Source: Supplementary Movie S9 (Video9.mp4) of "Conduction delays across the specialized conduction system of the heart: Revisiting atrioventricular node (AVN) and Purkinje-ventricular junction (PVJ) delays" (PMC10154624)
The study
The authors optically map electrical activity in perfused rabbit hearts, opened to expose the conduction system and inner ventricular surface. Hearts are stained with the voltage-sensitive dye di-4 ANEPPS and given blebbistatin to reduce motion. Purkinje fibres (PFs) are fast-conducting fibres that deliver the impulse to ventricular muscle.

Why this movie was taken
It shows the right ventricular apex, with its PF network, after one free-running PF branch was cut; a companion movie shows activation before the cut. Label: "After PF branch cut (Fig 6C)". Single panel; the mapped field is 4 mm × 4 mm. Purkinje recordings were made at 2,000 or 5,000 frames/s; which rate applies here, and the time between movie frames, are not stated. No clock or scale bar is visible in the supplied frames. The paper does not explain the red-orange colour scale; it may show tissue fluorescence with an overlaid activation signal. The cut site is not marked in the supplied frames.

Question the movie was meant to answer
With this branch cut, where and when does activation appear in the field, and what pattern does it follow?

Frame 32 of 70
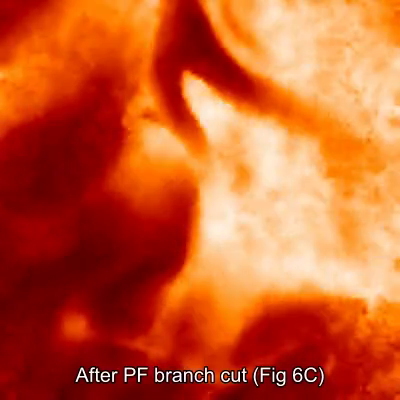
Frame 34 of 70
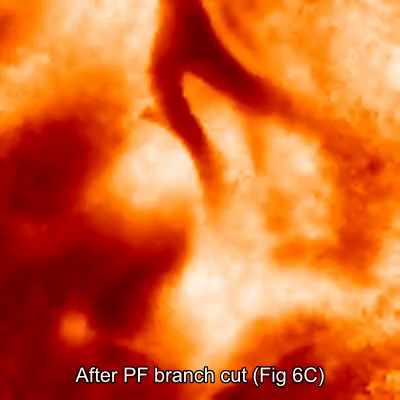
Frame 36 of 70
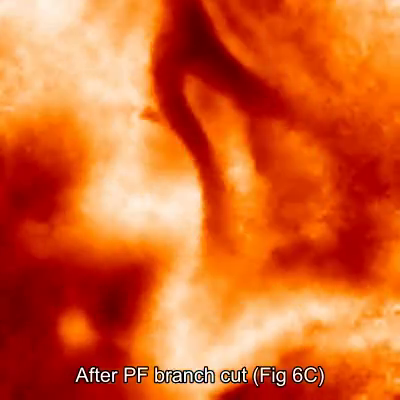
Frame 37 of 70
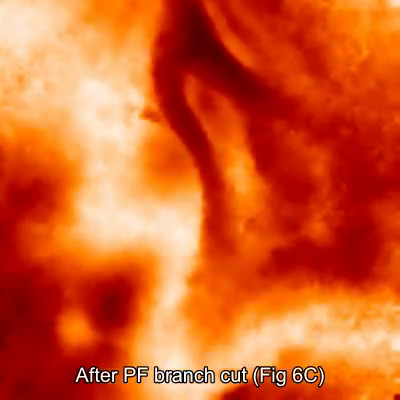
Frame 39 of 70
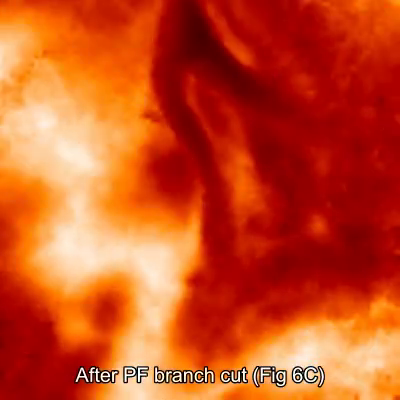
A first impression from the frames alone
The spot at the thread's end brightens before the muscle separating it from the wave. Seen: in the close-ups the spot rises progressively from about frame 30 and is clearly brighter by 34-36, while the muscle island between it and the main front stays dark until about 38-40. This corrects my notes, which said the spot hardly changed and was unlikely to be early. Scattered light should brighten the nearer island at least as strongly, so scatter alone is a poor explanation, although a bright spot would show a proportional artefact more strongly. Inference: the thread may be a surviving Purkinje strand carrying current to an insertion. The muscle on the spot's outer side fires only from about 41-45, so any such junction would be slow, or the strand would be electrotonically loading tissue it cannot yet excite. The spot could also be the retracted stump of the cut branch; the cut site is unmarked.

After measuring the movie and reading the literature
Strand-end spot brightens slowly, but peaks on time
A bright spot at the end of a thin strand in a rabbit heart has a drawn-out signal that reaches half its own height before the nearby muscle does, but it gains no more brightness than its surroundings at first and does not peak earlier, so early firing is not shown.

What could not be done comes first: raw fluorescence is not supplied and the pre-cut movie was not among the five I could open. Everything below is one spot in one beat, read from a processed movie.

After a free-running Purkinje branch is cut, a wave enters this apical field from the top and sweeps to the lower left, as the authors report. A bright knob at the end of a thin strand seems to brighten before the muscle between it and the wave. The first reader proposed a surviving Purkinje strand feeding a slow junction.

Part of this holds. Relative to its own height, the knob reaches one quarter and one half about 2.6-2.8 frames before its surrounding ring, and none of 216 comparison positions was as early.

But it does not peak early: frame 44.4, against 44.1 in the ring and 43.0 in the island. It does not gain more brightness than its ring: the excess by frame 35 is 0.4 units, equalled or exceeded at 64 of 216 positions. Most of what makes it stand out was there at rest. Those unit comparisons would be affected if pixels are scaled separately, which the uniform maxima suggest, so they cannot by themselves rule out a small real signal.

The shape suggests the cause. Early on, the knob copies its ring (correlation 0.993), then makes a main peak only about two thirds as tall. Its pulse is wide on both sides. A borrowed early glow with a small own peak would bring the fractional crossings forward without any earlier firing. Optical mixing is known to lengthen upstrokes, and this movie was made with 13 ms filters. I infer mixing; I have not tested it.

Two results went against my first explanation. High resting brightness alone is not enough: only 3 of 20 other bright-at-rest structures show such a lead. A field-wide haze adds nothing to the fit. The light, if borrowed, is local.

The Purkinje reading is not supported but not excluded. Peaks along the strand keep pace with the muscle front, and the early component is absent midway, although present near the knob. A cut stump is unlikely, since Fig 6A shows knob and strand with the cut line elsewhere. Fig 6C plots a slightly earlier patch at about the knob, undiscussed in the passages read; it comes from the same recording and is no independent support.

I rate a broadened optical signal at about 65%, and a real slow junction at 12%. Unsmoothed traces from the knob would decide.

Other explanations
(a) Weak, slow but real early depolarisation of a strand insertion, conducted or electrotonic (about 12%). FOR: relative foot earlier than all 216 comparison positions; fitted early component 0.37 at the spot, 0.18 at x=90 and 0.20 just below it; Fig 6C has a slightly earlier patch there. AGAINST: early component is 0.03 and 0.00 at x=100 and 110, between spot and wave; strand peaks run 38, 41, 43, 43, 44, 44 from x=150 to the spot, alongside the muscle front; no local excess in units; the broad falling side is not explained.
(b) Purely a high-resting-level display effect (about 8%). FOR: spot prominence exists at rest. AGAINST: 17 of 20 other bright-at-rest structures show no such lead.
(c) Two layers at different depths beneath or within the spot (about 12% as sole cause; overlaps the main explanation). FOR: the fit needs early (0.37) and late (1.07) parts with none between. AGAINST: no distinct early peak at the spot; dip at most 3 units.
(d) Stump of the cut branch (about 3%). AGAINST: Fig 6A, carrying the planned cut line, already shows spot and strand, and the line lies elsewhere.
(e) Motion: centroid drifts about 1-3 px over the movie; a contribution is not excluded.

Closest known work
PMC4164003 (opened) is nearest: a simulation in which light gathered near cavities lengthens the optical upstroke and adds an early hump. Same kind of distortion; differs in being simulated and epicardial, with no strand.
PMC4400155 (opened): rabbit optical versus microelectrode upstrokes; splits lengthening into depth and lateral-scatter parts. Different dye and surface.
PMC10154624 (opened, source): small early Purkinje upstrokes before the muscle upstroke (Fig 4); the spot has no separate early peak.
PMC12089142 (opened): rabbit right-ventricular endocardial mapping, concluding most Purkinje-muscle junctions are quiet at baseline; does not show a strand end.
PMC6798176: abstract in search only.
What is left as new: only an unexplained broad signal at one spot.

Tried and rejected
RGB-sum traces are non-linear and were replaced by the inverted colour table. A frame 16-22 rise at the spot was mapped and is not distinct from speckle. A separate early peak was sought: at most a 3-unit dip at the spot, small humps below it and in the corner. The control near (230,60) gave no local lead. The claim that high resting level alone explains the lead was tested and dropped: 3 of 20. Adding a field-wide glow to the ring did not improve the fit (weight -0.01), so a field-wide haze is not supported as the source; the early signal is local. The pre-cut movie was not found in five files; Video4 duplicates the main movie.

